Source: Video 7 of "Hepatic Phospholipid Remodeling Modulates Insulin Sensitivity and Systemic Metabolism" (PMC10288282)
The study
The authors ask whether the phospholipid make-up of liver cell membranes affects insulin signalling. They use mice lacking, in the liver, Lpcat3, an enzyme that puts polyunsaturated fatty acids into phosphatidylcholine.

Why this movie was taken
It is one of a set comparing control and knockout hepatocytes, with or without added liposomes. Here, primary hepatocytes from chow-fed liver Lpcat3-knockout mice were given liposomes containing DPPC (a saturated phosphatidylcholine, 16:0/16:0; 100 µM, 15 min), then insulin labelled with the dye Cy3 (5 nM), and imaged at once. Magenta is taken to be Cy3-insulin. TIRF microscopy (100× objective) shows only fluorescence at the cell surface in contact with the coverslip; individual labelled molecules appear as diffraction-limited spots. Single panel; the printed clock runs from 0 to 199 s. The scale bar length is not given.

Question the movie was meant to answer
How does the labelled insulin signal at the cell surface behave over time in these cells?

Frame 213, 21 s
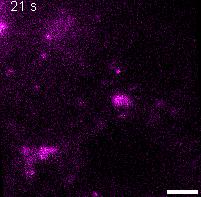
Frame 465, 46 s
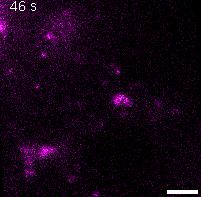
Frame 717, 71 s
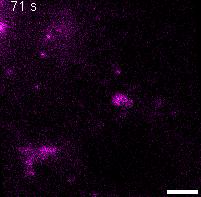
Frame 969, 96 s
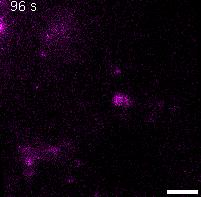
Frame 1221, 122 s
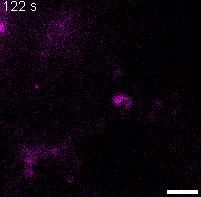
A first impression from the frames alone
A whole insulin-rich arm leaves the imaged surface within about one to three seconds. The frames show the brightest arm still strong at 71 s, weaker at 74 s and largely gone at 80 s. Its stem, its corner and the compact patch remain, and the arm does not return. Earlier measurement put the loss at about 80% of contrast. Bleaching of many dyes would be gradual, and a focus change would affect the neighbours too. Inference: a pre-assembled group of receptors, or an endosome already under the membrane, moved deeper as one unit, or a local strip of membrane peeled from the glass. Either would mean cargo can leave in bulk rather than one pit at a time.

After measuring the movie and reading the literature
One insulin-bright body vanishes within three seconds
One compact insulin-bright body, not the whole arm, lost its light at about 74 s over two to three seconds while broadening sideways; sudden losses of bright bodies also occur in all six movies checked, including one with transferrin, so the loss is not special to insulin, and whether the body spilled its contents or left the surface cannot be decided.

First, what is missing. No test here separates spilled content from departure: there is no membrane dye, endosome marker, second depth or dark interval. The most direct available test, a cloud of escaping dye at the moment of loss, was not significant for this event (p=0.08 near, 0.39 far).

The loss itself is real. Inner-arm signal falls from 110 to 46 units around 74.05 s, while corner, stem, foot and compact patch show no step; it takes 2-3 s. But the arm does not leave. One nearly round body, sigma about 4 px, disappears from an arm that stays.

Its manner of loss is informative. The centre dims before the 6-9 px rim by 0.81 s (CI 0.46-1.16), or 0.60 s in a second fit. The footprint broadens as it fades, preferred over static dimming by dBIC 105 and over motion alone by 96, although the noise model makes these optimistic; slow eastward motion also helps. The arm tip gains 10 units against a null SD of 2.0. A rigid body rising straight away from the glass would do none of this. A body that opens and spreads would; so might one that stretches as it is pulled aside.

Other movies restrain the claim. Abrupt losses occur in 6 of 6 movies, 53 of 117 bright spots, including 11 of 29 in a transferrin control. They are therefore not specific to insulin, DPPC or the knockout, and one field per condition forbids comparing rates. In the transferrin control 3 of 4 tested losses throw out a transient cloud, ranking first or second of 466 time points, which I read as dispersal. Among 20 insulin losses only 1 gives a near-ring cloud at the test's floor, about chance, and the two other slow insulin losses dim simultaneously. So dispersal is seen for transferrin, suggested for one insulin body, and not shown for insulin generally.

Cause is untested. Light damage is plausible: continuous exposure, 488 nm excitation, and dye-loaded endosomes in another system release cargo under light (PMC3056768). Abrupt plaque internalisation is the precedent for departure (PMC2731173).

The paper reads the fading as endocytosis from stills at 50 s intervals and describes no such step.

Verdict: observation partly confirmed, cause undecided, opening or spreading about 42%, departure about 38%. Sparse illumination would test light damage: losses should follow dose, not clock time. A quencher in the medium would then separate surface release from rupture into the cell.

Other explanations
1. Departure of an intact or deforming endosome or receptor group, obliquely (first reader's main idea): about 38%. FOR: abrupt, local, permanent; eastward motion about 1 px/s adds to the fit (dBIC 31); no significant cloud; two comparable slow losses dim uniformly; plaques are known to move inward abruptly (PMC2731173). AGAINST: a rigid straight retreat predicts simultaneous dimming and constant width, and neither is seen here. A body that stretches or goes out of focus as it leaves is not excluded.
2. Local membrane peeling: about 9%. FOR: a south-to-north-east sweep. AGAINST: arm and diffuse signal persist and the tip brightens. No membrane dye.
3. Drainage along a tubule or cleft forming the arm: about 8%. FOR: tip gain. AGAINST: roughly 6% of the flux arrives there.
4. Bleaching: <2%. Pre-drop decline is gradual and neighbours show no step.
5. Focus, drift, illumination, codec: about 1%.

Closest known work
Nearest opened: PMC3056768 (passages). Same: single bright endosomes lose dye-labelled cargo within hundreds of ms of light, cargo seen diffusing away. Differs: TMR-TAT peptide, HeLa, widefield, micromolar dose; no natural ligand.
PMC2731173 (opened at passages): long-lived clathrin plaques move inward abruptly. Same: abrupt end of a persistent surface structure. Differs: coat label; no broadening or cargo cloud in the passages read.
PMC4571095 (opened at passages): TIRF exocytic events of transferrin-receptor vesicles in HeLa. Differs: receptor-EGFP, not dye ligand.
PMC4685267: keyword query returned no passage, so abstract only; PMC7793540, PMC5525284 and PMC2695004: abstracts only, not opened.
LEFT AS NEW: stepwise loss of compact labelled-insulin bodies in hepatocytes, with broadening in one event, and transient clouds in transferrin losses of the same paper. Ten searches found no report of this in insulin-labelled hepatocytes; the kinds of event are known.

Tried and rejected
Whole-arm loss: rejected. Bleaching, focus, drift, saturation, codec: rejected. Specificity to insulin, DPPC or LKO: rejected. Cloud in the main event: not significant (a check z <=1.9; a check about 1.5-2.6 SD; a check p=0.08 and 0.39). Cloud as a general feature of insulin losses: not supported (a check median z about 1 or less; a check near ring 1 of 20 at the floor p, far ring 2 of 20). Centre-first loss as a general feature: not supported; two other slow losses are simultaneous, most others finish within one 0.4 s frame and cannot be timed, and several rim fits failed because the rim drop was too small or neighbours interfered. One transferrin event of four gave no significant cloud (p=0.06 and 0.08). 'Gain' events of a check: partly a by-product of the fade correction. The census's second main-movie hit (135 s) was not examined.

